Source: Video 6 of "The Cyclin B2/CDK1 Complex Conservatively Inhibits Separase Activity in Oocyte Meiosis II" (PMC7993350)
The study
The authors ask whether cyclin B2, a partner of the kinase CDK1, affects separase, the protease that cleaves cohesin, in mouse oocytes in meiosis II. They inject mRNAs into ovulated metaphase II oocytes from ICR mice and activate them parthenogenetically with strontium chloride.

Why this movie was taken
It is the experimental condition, paired with a control oocyte in Movie 5. About 2 h before activation the oocyte received mRNAs for a separase sensor (200 ng/µl) and myc-Δ50cyclin B2 (500 ng/µl), a non-degradable cyclin B2 lacking its destruction box. The myc tag is not fluorescent. The sensor is shown in green and red (mCherry), yellow where they overlap; a shift to mCherry signal alone is the readout of separase activity. Single panel, live confocal imaging (30 z-slices, 2 µm apart). Printed clock runs 0 to about 4 h 58 min, 55 frames, averaging about 5.5 min apart. Scale bar 20 µm.

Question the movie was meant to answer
What happens to the sensor signal and the chromosomes over time after activation in this oocyte?

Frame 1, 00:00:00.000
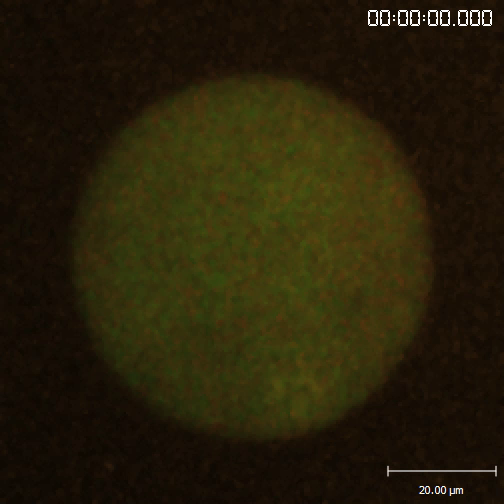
This is a mouse oocyte arrested at metaphase II, a single cell about 65-70 µm across whose chromosomes normally sit on a spindle near the cortex. In such oocytes, Emi2 restrains the APC/C, so cyclin B keeps CDK1 active and securin holds separase inactive while cohesin joins the sister chromatids. Strontium mimics fertilization by triggering calcium rises that destroy Emi2. The freed APC/C then degrades securin and cyclin B, separase cleaves cohesin, and the sisters part. CDK1 bound to cyclin B1 is known to inhibit separase as well. Here Δ50cyclin B2 cannot be degraded, so the experiment tests whether cyclin B2 can hold separase back even when securin can still be destroyed.

The sensor presumably carries a cleavable cohesin fragment between mCherry and a second fluorophore, with mCherry anchored to chromatin, so cleavage would leave mCherry alone on the chromosomes. At this moment the oocyte has only dim sensor, with both fluorophores spread through the cytoplasm, probably because translation from the injected mRNA is still recent. A slightly brighter patch near the cortex carries both signals and is probably the chromosomes beginning to load sensor, though no plate is resolved. Nothing yet indicates separase activity, but signal this weak makes a poor baseline.

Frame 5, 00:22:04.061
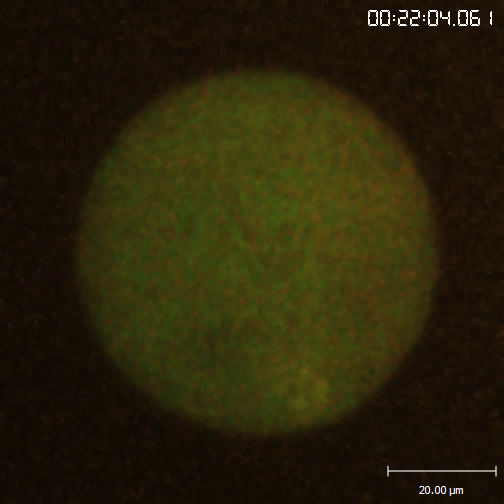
The oocyte is still building up sensor, and nothing here shows that separase has acted on it. Both fluorophores have brightened slightly and together through the cytoplasm over 22 minutes, as expected if ribosomes are still translating the injected mRNA and the protein is outpacing its turnover.

The patch beneath the cortex has stayed in the same place and become a little more distinct, which strengthens the guess that it is chromatin binding sensor. It still carries both signals, with no shift toward mCherry alone, and it has not split into two groups, so neither sensor cleavage nor sister separation is visible.

This does not yet show that Δ50cyclin B2 is blocking separase. Strontium-activated mouse oocytes commonly need tens of minutes for calcium rises, Emi2 loss and securin destruction before anaphase II, so an uninhibited oocyte could look much the same now. Chromatin signal this faint could also hide a small amount of cleavage.

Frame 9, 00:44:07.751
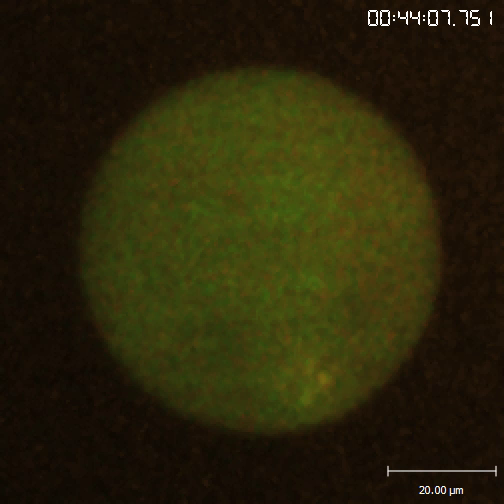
The oocyte's chromosomes are still gaining sensor, and they show no convincing sign of separase activity. The patch beneath the cortex now resolves into a few small bright spots, probably single chromosomes or clusters of them, as more of the newly made sensor binds chromatin. This supports reading the patch as chromosomes.

The brightest spot leans toward mCherry, while its neighbours keep a strong second fluorophore. Active separase should act on all the chromosomes within minutes, so one spot in so dim a signal more likely reflects noise or a slight mismatch between the channels than local cleavage.

The spots stay within the same small region without parting into two sets, and the cortex shows no polar body bulge, so anaphase II is not evident. That would fit Δ50cyclin B2 keeping CDK1 active and separase restrained, but a late response to strontium would look the same. The control's timing, and later frames, are needed to tell these apart.

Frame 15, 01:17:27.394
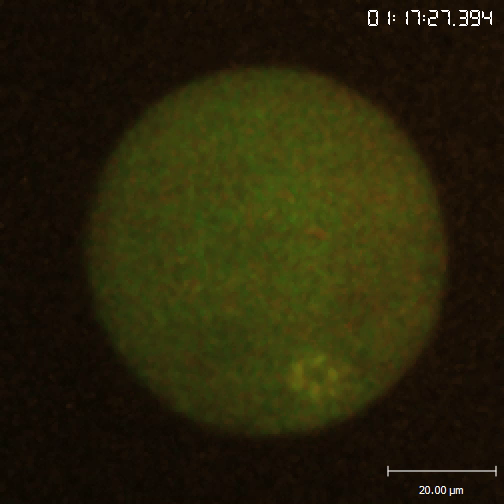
The oocyte appears to be holding its chromosomes in a metaphase arrangement, with no sign that separase has cleaved the sensor. Over 33 minutes the spots beneath the cortex gradually resolve into a ring about 9-11 µm across with a dark centre. Mouse metaphase II chromosomes typically encircle the spindle like this when the plate is viewed along the spindle axis, so the ring is probably the plate seen end-on, sharpened by further sensor binding or a slight spindle rotation.

The ring carries both fluorophores throughout, and the mCherry-leaning spot did not persist, which supports noise rather than local cleavage. Seen end-on, separating sisters could overlap, so the sensor is better evidence than the absence of two chromosome sets.

The wait so far does not show that Δ50cyclin B2 is restraining separase. At this clock time the paired control oocyte (Movie 5) also has one unsplit chromosome group carrying both fluorophores, so 77 minutes is too early for the two conditions to differ.

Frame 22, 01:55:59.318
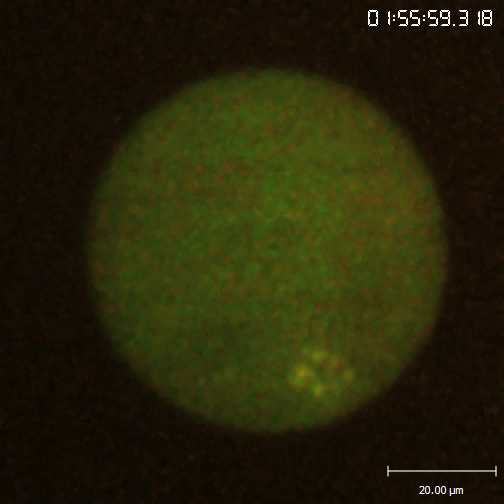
The oocyte still holds its chromosomes in a metaphase-like ring, and separase has produced no detectable sensor cleavage nearly two hours into the recording. The ring persists beneath the cortex throughout these 38 minutes, while its spots shift and vary in brightness. That probably reflects small chromosome movements on a live spindle plus changes in focus, and the ring's slightly wider look now is within that variation.

Both fluorophores remain on the chromosomes. The side of the ring that leans toward mCherry matches a similar lean in the nearby cytoplasm, so uneven channel detection explains it better than cleavage.

The compact chromosomes and the lack of a polar body fit sustained CDK1 activity. In other cells, though, stable cyclin B can block mitotic exit while sisters still separate, so the intact sensor is the more direct evidence on separase. It does not yet single out Δ50cyclin B2: the paired control oocyte also keeps an intact sensor and a single chromosome group at this clock time, so the pathway may simply not have fired in either cell.

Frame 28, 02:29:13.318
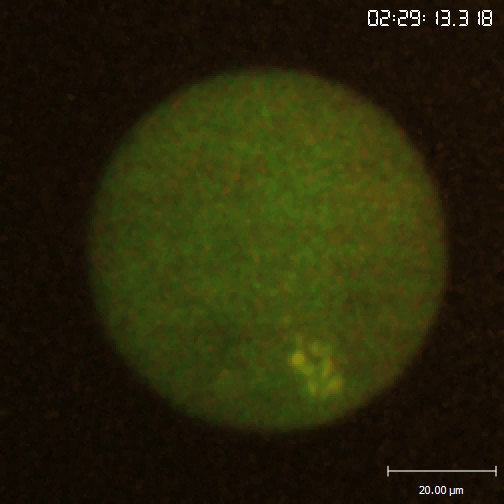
The oocyte's chromosomes are rearranging while their sensor stays intact, so the spindle is probably still dynamic even though separase shows no detectable activity. Over 33 minutes the open ring gradually becomes a more elongated, irregular cluster, roughly 12 by 8 µm, with a smaller gap inside. A plate tilting away from the end-on view would foreshorten this way, so spindle rotation is a likely cause, though chromosomes shifting within a loosened plate could look similar.

Separating sisters might also stretch the cluster, but no two matched sets emerge, and all the resolved chromosomes keep both fluorophores. The side that leaned toward mCherry now carries a more balanced signal. Cleavage cannot reverse, and although fresh sensor could partly mask it, this supports uneven detection.

Rearrangement by itself does not mark the Δ50cyclin B2 condition: the paired control's chromosomes change by this clock time from a ring to a narrow band, also with both fluorophores. The chromosomes here remain compact and the cortex smooth, consistent with persistent CDK1 activity, but the comparison does not yet show that Δ50cyclin B2 is what restrains separase.

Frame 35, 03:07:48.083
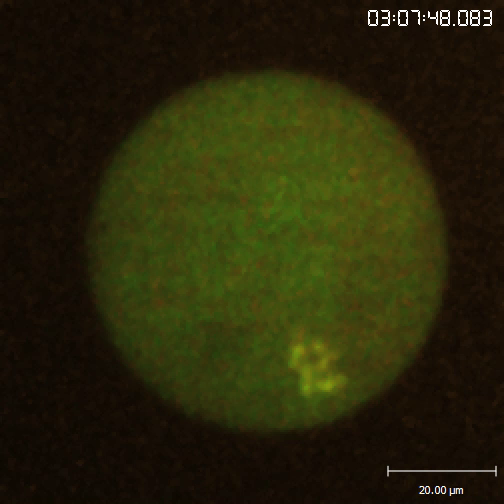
The oocyte still holds its chromosomes together with intact sensor after more than three hours, so separase has made no detectable cut. The chromosomes keep both fluorophores, and several of the brightest now lean toward the second one, the opposite of what cleavage would leave.

The chromosomes keep shuffling within the same patch: an open ring is visible again, with a short arm of chromosomes joined to its cortical side. A plate tilting steadily should have closed into a narrow bar, so my spindle-rotation explanation now looks weaker than chromosomes shifting within a loosened or distorted plate. Nothing ties this to Δ50cyclin B2, because the paired control's chromosomes also changed shape over these hours, with a bright clump beside a ring; the spindle is unlabelled in both.

The ring and arm are unequal, connected and not moving steadily apart over 38 minutes, whereas anaphase usually separates sisters within minutes. With no polar body or nucleus forming, sustained CDK1 activity remains likely. The control at this clock time still has one chromosome group with both fluorophores, so separase restraint specific to Δ50cyclin B2 is not yet shown.

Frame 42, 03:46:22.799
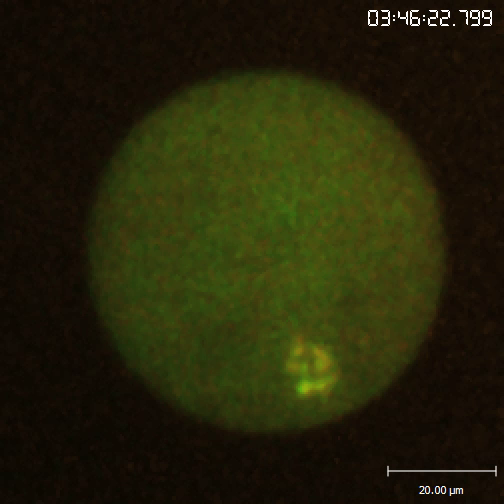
The oocyte keeps its chromosomes in one connected cluster with intact sensor almost 3 h 50 min into the recording, and now it clearly departs from its control. In the paired control oocyte (Movie 5), the chromosomes reach the cortex and shift to mCherry at about 3 h 18-3 h 30 min, and by 3 h 46 min two mCherry-dominated sets lie nearly 30 µm apart. Separase was therefore detectably active in that oocyte, and the sensor can report it.

Here the arm on the cortical side gradually draws in beneath the ring and becomes a short bar. A gap between ring and bar briefly suggests two sets, but the two are unequal, remain joined along one edge and stay within the same 11-12 µm. Chromosomes shifting on a distorted but still live spindle fit this better than sister separation.

The ring chromosomes now lean modestly toward mCherry, while the bar keeps a strong second fluorophore. In the control both sets lose most of the second fluorophore, so channel offset or uneven detection is more likely here than cleavage.

With the chromosomes still compact and no polar body or nucleus, Δ50cyclin B2–CDK1 probably restrains separase. One pair of oocytes cannot rule out that this one failed to activate.

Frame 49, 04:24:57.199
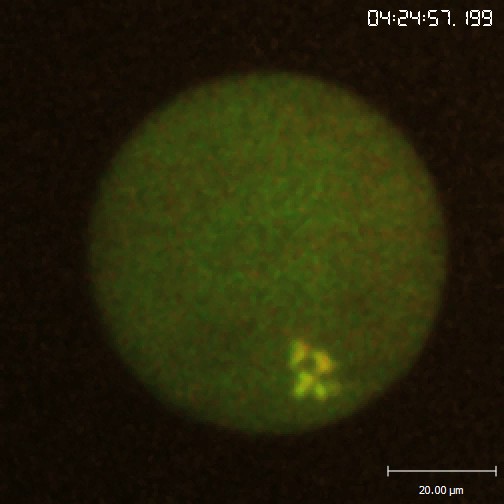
The oocyte still keeps its chromosomes in one loosely arranged cluster, with no detectable sensor cleavage nearly four and a half hours in. The gap between ring and bar closes within about 15 minutes as the cluster tightens. The bar then gives way to separate clumps, one of them reaching inward against the ring chromosomes. Sister sets moving apart should not mix again like this, so the remixing strengthens the case against anaphase. The whole group stays within about 11 µm beneath a smooth cortex. Pushing and pulling within a distorted spindle probably explains the movement, though overlap in depth could change how clumped the chromosomes look.

All clumps keep both fluorophores. The inner ones still lean toward mCherry, but in the clearest of these mCherry is offset to one side, which favours imperfect channel alignment over cleavage.

The paired control at this clock time has placed one chromosome set outside the egg in a polar body and kept a compact set inside. Activation therefore worked in that oocyte, and the absence of both polar body and nucleus here fits Δ50cyclin B2–CDK1 restraining separase and blocking meiotic exit. The control cannot show that this particular oocyte destroyed its securin.

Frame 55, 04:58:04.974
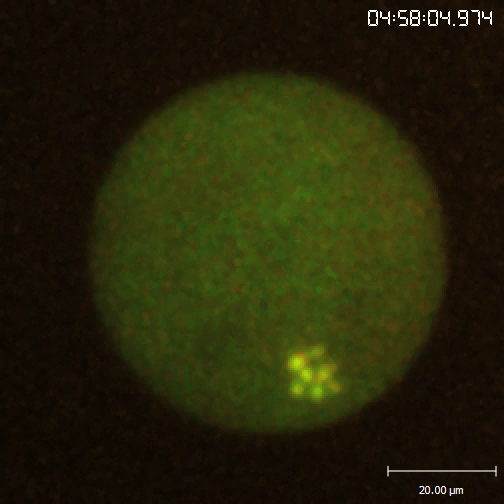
The oocyte ends the recording, nearly five hours in, with its chromosomes still compact and their sensor intact, so separase has made no detectable cut. The inner chromosomes that leaned toward mCherry now include the brightest clump, which is among the strongest in both fluorophores and leans toward the second one. This reversal again favours channel misalignment or focus over cleavage.

The chromosomes draw slightly closer, and the open ring breaks up over about 20 minutes into some seven clumps, one sitting near the former gap. They stay within about 10 µm without forming two sets, which fits chromosomes still being moved within a poorly ordered plate.

The paired control now has a separate polar body and a larger, rounded chromatin mass inside the egg, probably an early pronucleus; this oocyte shows neither. Its chromosomes probably remain condensed and together because Δ50cyclin B2 keeps CDK1 active and separase restrained, whether CDK1 binds separase, phosphorylates it or both. The movie cannot separate these. Excluding failed activation in this oocyte would need evidence that its securin was destroyed, and several oocytes in each condition.

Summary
At metaphase II, securin and CDK1–cyclin B restrain separase while cohesin holds the sister chromatids together. In other mouse work cyclin B1 alone can hold separase back without securin (PMC12436617). Strontium should trigger calcium rises that release the APC/C, which destroys securin and cyclin B. Here Δ50cyclin B2 resists destruction and could keep CDK1 active.

The oocyte starts with dim sensor throughout its cytoplasm and a faint patch beneath the cortex. Its chromosomes gather sensor, appear as spots by 44 min and form a ring by 1 h 17 min, probably the metaphase plate seen end-on. They then rearrange: an irregular cluster at 2 h 29 min, a ring with an arm at 3 h 08 min, a ring and bar at 3 h 46 min, and about seven clumps at 4 h 58 min. The chromosomes keep both fluorophores, never part into two lasting sets and stay beneath a smooth cortex. The oocyte forms no visible polar body or nucleus. Sustained CDK1 activity probably explains this, although neither CDK1 nor securin is visible.

The paired control (Movie 5) looks similarly undivided for about 3 h 10 min. Its chromosomes then shift to mCherry, two sets lie nearly 30 µm apart by 3 h 46 min, and a polar body follows.

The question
The chromosomes gain sensor and keep both fluorophores to the end, with no lasting shift to mCherry alone, so separase makes no detectable cut. They move within one cluster but show no anaphase. The difference from the control shows only after about 3 h 18 min, so the frames from 3 h 46 min onward are the best evidence. The ring and bar at 3 h 46 min look most like separation, but later remix.

The movie answers the descriptive question clearly from about 1 h 17 min; earlier signal is too weak to exclude slight cleavage. Fresh sensor could mask a small later cut, but a change like the control's should have been seen: there the mCherry-dominated phase lasts tens of minutes and spans many frames, although signal from both fluorophores rises again on its chromatin near the end. With the control, the movie supports cyclin B2 restraining separase. Failed activation of this one oocyte is still not excluded, and block of separase by direct binding cannot be told from a wider metaphase arrest by CDK1.

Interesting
First, the chromosomes keep rearranging after the ring forms. The control's chromosomes also change from ring to band and back toward a ring before anaphase, so movement on a live spindle, rotation and focus may suffice without any special effect of cyclin B2. What is peculiar here is the clumped arrangement late in the prolonged arrest, which might reflect loosened kinetochore attachments. I am confident of the movement, but not of the cause. Labelled tubulin and kinetochores, compared with uninjected and wild-type cyclin B2 oocytes, would test it.

Second, sensor enrichment on chromosomes grows severalfold over hours while the cytoplasm changes much less. If the anchor is histone H2B, as in a published sensor of this kind used in mouse oocytes (PMC12017502), this could mean slow exchange into condensed chromatin without DNA replication. I am fairly sure of the enrichment, but not of the mechanism. Photobleaching the chromosomes, with and without a translation inhibitor, would separate exchange from continuing supply.

Third, the disordered chromosomes stay at one site, their centre about 9-10 µm from the projected cell edge throughout, without a polar body bulge. The control's chromosomes instead shift tens of micrometres before anaphase, though rolling of that egg could contribute. Actin may hold the spindle in place here while CDK1 blocks extrusion. I am confident of the position in projection, but this explanation is a guess. Imaging actin and disrupting it or inhibiting CDK1 late in the recording would test both parts.

